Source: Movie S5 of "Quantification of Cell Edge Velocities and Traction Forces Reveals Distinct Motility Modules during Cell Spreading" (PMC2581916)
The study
The authors let suspended, immortalized mouse embryonic fibroblasts settle and spread on fibronectin-coated cover glass, film them by bright field and TIRF (total internal reflection fluorescence, which lights only about the lowest 100 nm next to the glass), and compare edge movement, force and protein location between the phases of spreading.

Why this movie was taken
It shows one cell in the earliest phase (P0, first contact with the surface), transiently transfected with VASP-GFP. VASP binds actin filaments and adhesion proteins and is known to stimulate actin polymerization. No drug treatment is mentioned. Left: bright field. Centre: VASP-GFP by TIRF, shown in grey. Right: merge, with VASP-GFP in green over bright field. The area below the panels is empty. The printed clock runs from 0 to 250 s over 26 frames, so about 10 s apart if evenly spaced. Scale bar (top left) 10 µm.

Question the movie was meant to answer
Where is VASP near the glass during early spreading, and does its distribution change as the cell edge moves?

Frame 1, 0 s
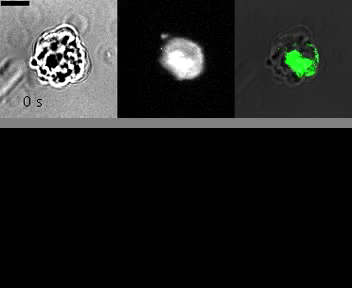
A fibroblast taken out of suspension is a rounded cell with spare, folded membrane over a contractile actin cortex. When its integrins bind fibronectin, they anchor it to the glass and signal to actin, and the cell flattens by pushing its edge outward. VASP sits at this junction: in other cells Ena/VASP proteins gather at focal adhesions and at lamellipodial or filopodial tips, where they help actin filaments elongate (PMC7239657). The movie asks whether VASP is already organised at the advancing edge or at adhesions during first contact (P0), or is simply spread through the cytoplasm near the glass.

Here the cell has landed but barely spread. Its body, about 20 µm across, is still thick and refractile, with a lobed outline and one smooth dome that suggest blebbing is already under way. VASP-GFP lights a smaller, off-centre patch roughly 16 µm wide, so only part of the underside is probably close to the glass. Within it VASP is strongest in a broad inner area, with a fainter rim along one side; a small separate spot may be a second point of contact. No adhesion-like spots show outside the inner area, but that area is at the display maximum, so spots inside it would be hidden. TIRF brightness rises with both closeness and VASP amount, so the bright interior need not mean VASP recruitment.

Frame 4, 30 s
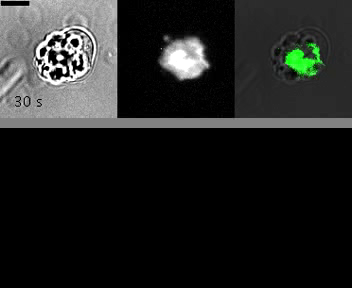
The cell is blebbing rather than crawling outward. On one side a smooth dome swells out by about 4 µm within the first 10 s, roughly 0.4 µm/s, then stops gaining reach and begins to shift round the body by 20–30 s, while bulges elsewhere sink back by 1–2 µm. In other cells, blebs form where cortex weakens or detaches from the membrane and pressure pushes cytoplasm in; growth typically stops after 10–30 s, then actin reassembles and the bleb retracts (PMC4632591). The clear, rounded, fast dome fits that, though actin-driven spreading isn't excluded.

VASP-GFP near the glass follows only part of the way. The contact patch pushes about 2 µm under the dome by 10–20 s but still ends about 3 µm short of its rim, so much of the dome probably overhangs the glass, and VASP there would go undetected. A pointed extension appears beside the dome from 20 s. The small separate spot almost disappears at 10–20 s and is back by 30 s about 1 µm away, as a touchdown lost and regained would look. VASP remains strongest in the interior, with no distinct adhesion spots around it.

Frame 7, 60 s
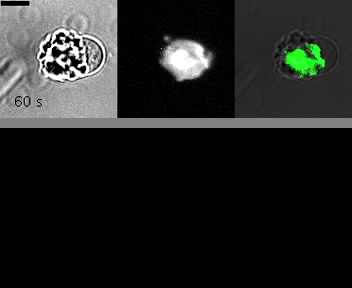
The bleb keeps moving around the cell instead of retracting as a whole. Its front advances another 3–4 µm along a new direction at a fairly steady rate of about 0.1 µm/s, while the flank that bulged first draws back by over 2 µm into the lobed body. In other rounded cells such travelling blebs arise when cortex reassembles on one flank while membrane keeps peeling from cortex on the other; that probably applies here. Small granules fill the dome, so cytoplasm has entered it, and the opposite side of the body moves about 1 µm toward it, consistent with contraction or a slight shift of the whole cell. The sharp boundary at the dome's base could be cortex left behind.

VASP-GFP contact shifts the same way without reaching the front. It withdraws about 1.5 µm from beneath the first flank, and between 40 and 60 s a faint, smooth lobe advances 2–3 µm under the bleb's new axis, just beyond a brightening band that fills the former notch. The underside is probably settling onto fibronectin as the bleb passes over, though VASP enrichment in the band is possible. The outermost 3 µm or so remains dark, so membrane is advancing ahead of detectable VASP near the glass.

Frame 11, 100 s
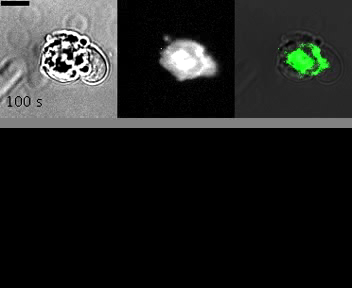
The bleb now travels sideways more than it grows. Its front gains only about 1 µm, but from about 80 s one shoulder flattens and draws in while the opposite flank bulges about 4 µm around the body, folding a sharp cleft against it by 90–100 s. This supports the travelling-bleb reading: cortex is probably re-forming and contracting on the trailing flank, so pressure pushes cytoplasm into still weakly supported membrane on the other. The far side of the body again moves about 1 µm inward, while the VASP contact patch beneath it stays put, so the body seems to contract or shift over an anchored underside rather than the cell sliding.

Under the bleb itself, VASP contact moves. The patch advances 2.5–4 µm beneath the leading flank and withdraws about 1 µm beneath the trailing one, so its tip swings in the same direction as the bleb. The lobe's smooth, dimmer signal is what cytoplasmic VASP in newly apposed membrane would give. It still ends 2–4 µm short of the bleb's edge, with no VASP line at the front and no adhesion-like spots.

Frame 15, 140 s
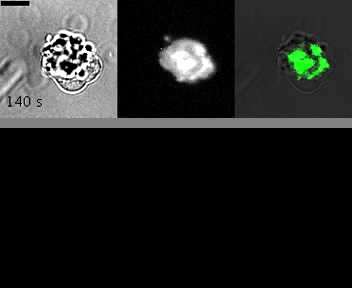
The bleb keeps circling the body in the same direction, now retracting behind and bulging ahead. By 110–120 s the sharp cleft has opened as the bleb pushes into the neighbouring flank. From 130 s a new dome rises there, reaching 4–5 µm beyond the former body edge, while the older rim draws in by just over 2 µm. That retracting lobe turns from smooth to granular and crumpled, as expected if actin cortex has re-formed and is contracting. Pressure then probably drives cytoplasm into weakly supported membrane next door.

The VASP contact patch follows with a delay: its pointed tip blunts, drawing in by about 1 µm, and its side facing the new dome fills out by about 1–1.5 µm, with the brighter band now curving that way. Beneath the older rim the contact withdraws less than the membrane above, so it yields only partly. VASP still ends 3–4 µm short of the new dome's front. The brighter band could reflect closer apposition or local VASP enrichment; it has not resolved into discrete adhesions.

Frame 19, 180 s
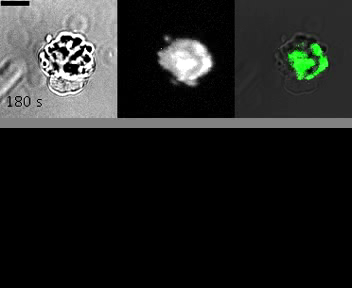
The cell finishes retracting the older lobe while its newer dome keeps creeping around the body in the same direction. The crumpled lobe is absorbed into the body outline by 170–180 s, probably by contraction of rebuilt cortex. The dome's front gains only about 1 µm, but its leading flank swings outward by 2–3 µm and forms a sharp cleft against the body from 170 s. By 180 s the dome is granular with a slightly wavy rim, perhaps early cortex reassembly. The body wall opposite the retracted lobe bulges by up to 1 µm, consistent with displaced cytoplasm.

The VASP contact patch draws in by 1–1.5 µm under the retracted lobe. Meanwhile a faint, blunt extension advances 1.5–2 µm beneath the dome, reaching farthest at 160–170 s and already shrinking at 180 s, when a second small spot lights up ahead of it in the direction of travel. Contact near the glass is thus still moving round with the bleb, probably as membrane touches down and lifts, though local VASP recruitment can't be excluded. VASP ends about 2–4 µm behind the dome's edge. Since about 70 s the brightest interior zone has shrunk to roughly half its area, so VASP or closeness there is also changing slowly.

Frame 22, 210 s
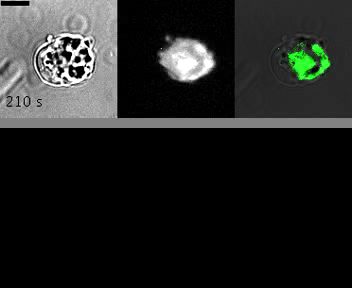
The travelling bleb takes its largest sideways step of the movie. By 190 s the cleft at its leading flank has vanished: membrane there has swept outward by about 3 µm and wraps the neighbouring body wall as a thin crescent. By 200–210 s the crescent reaches farther round in the same direction, about 1.5–2 µm beyond the former wall. The older front meanwhile draws in by about 3 µm, leaving a rounder outline. Membrane is probably peeling from cortex ahead while rebuilt cortex contracts behind; the granular, wavy rim seen at 180 s fits early rebuilding, since that side is the one that retracted.

VASP-GFP contact makes one more step and then lags. At 190 s the small spot beneath the dome gives way to a faint ledge farther along in the direction of travel, about 2 µm out from the old margin, while the blunt extension withdraws. Both fade by 210 s, so these contacts are transient rather than lasting adhesion. Farther ahead, under the crescent's leading part, the patch margin barely moves and lies roughly 2–4 µm behind the cell edge. The patch's opposite tip extends about 1 µm, perhaps a small new contact. Fast edge movement still proceeds without detectable VASP at the front near the glass.

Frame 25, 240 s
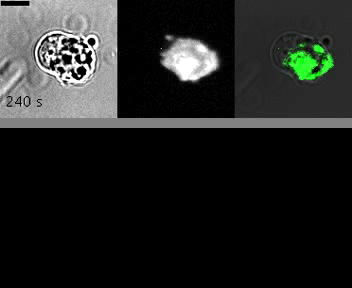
The bleb keeps travelling the same way around the body. The older flank draws in by about 3–4 µm, fastest from 220 to 230 s, while membrane ahead swells outward by 2–3 µm. A new notch behind the dome by 240 s fits contraction of rebuilt cortex on the trailing side. Separately, a smooth bleb about 4 µm wide rounds up from a small bump elsewhere on the body by 230 s, so cortical weak points are probably not confined to the travelling front.

VASP-GFP contact now stops following the dome: no new lobe forms under most of it, and the patch ends about 4 µm or more behind its edge. Beneath the retracting flank the patch margin draws in by nearly 2 µm. The small VASP spot under a surface knob stays nearly in place as the dome swells past it, consistent with a local anchor. On the opposite side, where no bleb is passing, the patch advances another 1–2 µm at about 0.05 µm/s and reaches 2–3 µm beyond the thick body. A thin, low protrusion is probably spreading there, since a fixed channel offset would not grow. The bright interior zone also enlarges again. No discrete adhesions are evident.

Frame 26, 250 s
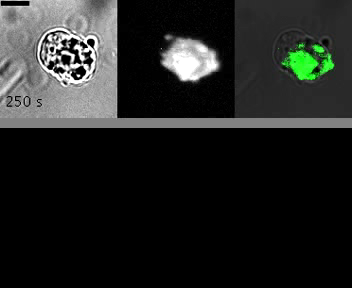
The bleb takes one more, smaller step in the same direction. Membrane at its leading shoulder advances about 1 µm, while the trailing flank draws in by about 0.7–1 µm and the notch behind it flattens into the body outline. Granules now fill more of the dome, so cytoplasm is still moving in as cortex probably rebuilds and contracts behind the front. The separate small bleb neither grows nor retracts, so its expansion has paused.

VASP-GFP keeps almost the same outline and still ends roughly 2–4 µm behind the dome's edge. The small spot persists, and the opposite tip holds its position beyond the thick body. The bright interior enlarges by about a quarter, continuing an increase under way since 210 s, which could mean closer apposition or more VASP.

Across the movie, the edge circulates by blebbing over an anchored contact patch that grew by about a quarter. Until about 190 s faint VASP lobes came and went beneath the passing bleb, always short of its front; afterwards they did not. VASP shows no leading-edge line or clear adhesions near the glass, although VASP in overhanging membrane would go undetected.

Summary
A suspended fibroblast landing on fibronectin has a contractile actin cortex under spare membrane. Here it moves its edge by blebbing above a small contact zone, with little change in overall outline area. A smooth dome swells about 4 µm within 10 s and then travels one way around the body, advancing on each new flank: at about 0.1 µm/s from 30 to 60 s, onto the next side from 130 s, with the older lobe absorbed by 170–180 s and membrane wrapping the next wall at 190–210 s. The bulge has covered about three-quarters of a turn by 250 s. Cytoplasmic granules enter the dome, and older flanks crumple and retract. Probably pressure drives cytoplasm ahead while rebuilt cortex contracts behind, as in other blebbing cells. Neither actin nor myosin is labelled, so this mechanism is inferred. The centre of the VASP-GFP contact patch stays anchored, but the patch grows by about 25%, mostly before 160 s, and its margin shifts by up to 5 µm on one side. A separate small bleb appears by 230 s.

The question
Partly answered. Near the glass, VASP-GFP forms a broad patch, brightest in the interior and, from about 40–60 s, along a curved band near one margin. It forms neither a line at the moving edge nor visible distinct adhesions; the same study's movie of a later-phase (P2) cell shows both discrete VASP spots and a fine VASP edge line, so this reporter can reveal them. The brightest interior here is at the display maximum and could hide small adhesions. VASP's distribution does change as the edge moves: until about 190 s, faint lobes of contact advance 2–4 µm beneath the passing bleb and withdraw behind it, circling in the same direction but ending about 2–4 µm short of the moving front. From about 210 s the patch no longer follows. The bulge probably overhangs the glass, where TIRF cannot detect VASP, so absence from the whole edge is not shown. Without a membrane or volume marker, brightness cannot separate VASP recruitment from closer apposition. This is one cell.

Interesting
1. The bulge keeps one direction of travel through about three-quarters of a turn. Re-formed cortex behind may block backtracking. The direction is clear, the cause a guess. Image membrane, actin and myosin together in many cells, then inhibit myosin or weaken membrane–cortex linkage.

2. The curved VASP band outlasts the first bulge, and from about 200 s the patch beside it spreads 2–3 µm beyond the thick body at about 0.05 µm/s, with no bleb there. It could be early adhesion with a thin protrusion or simply a close-contact zone. Its persistence and advance are fairly clear, its nature uncertain. Compare VASP with a soluble fluorescent protein and paxillin in TIRF, and measure membrane–glass distance by interference reflection.

3. Contact beneath the bulges has different fates. Contact under the first side the bleb crossed is partly kept, the lobe and spot under the later dome fade by 210 s, and little forms after that. Perhaps only contacts with enough integrin engagement hold, or the later bulges ride higher off the glass. I am moderately sure of the difference. Vary fibronectin density or block integrins while tracking membrane–glass contact.

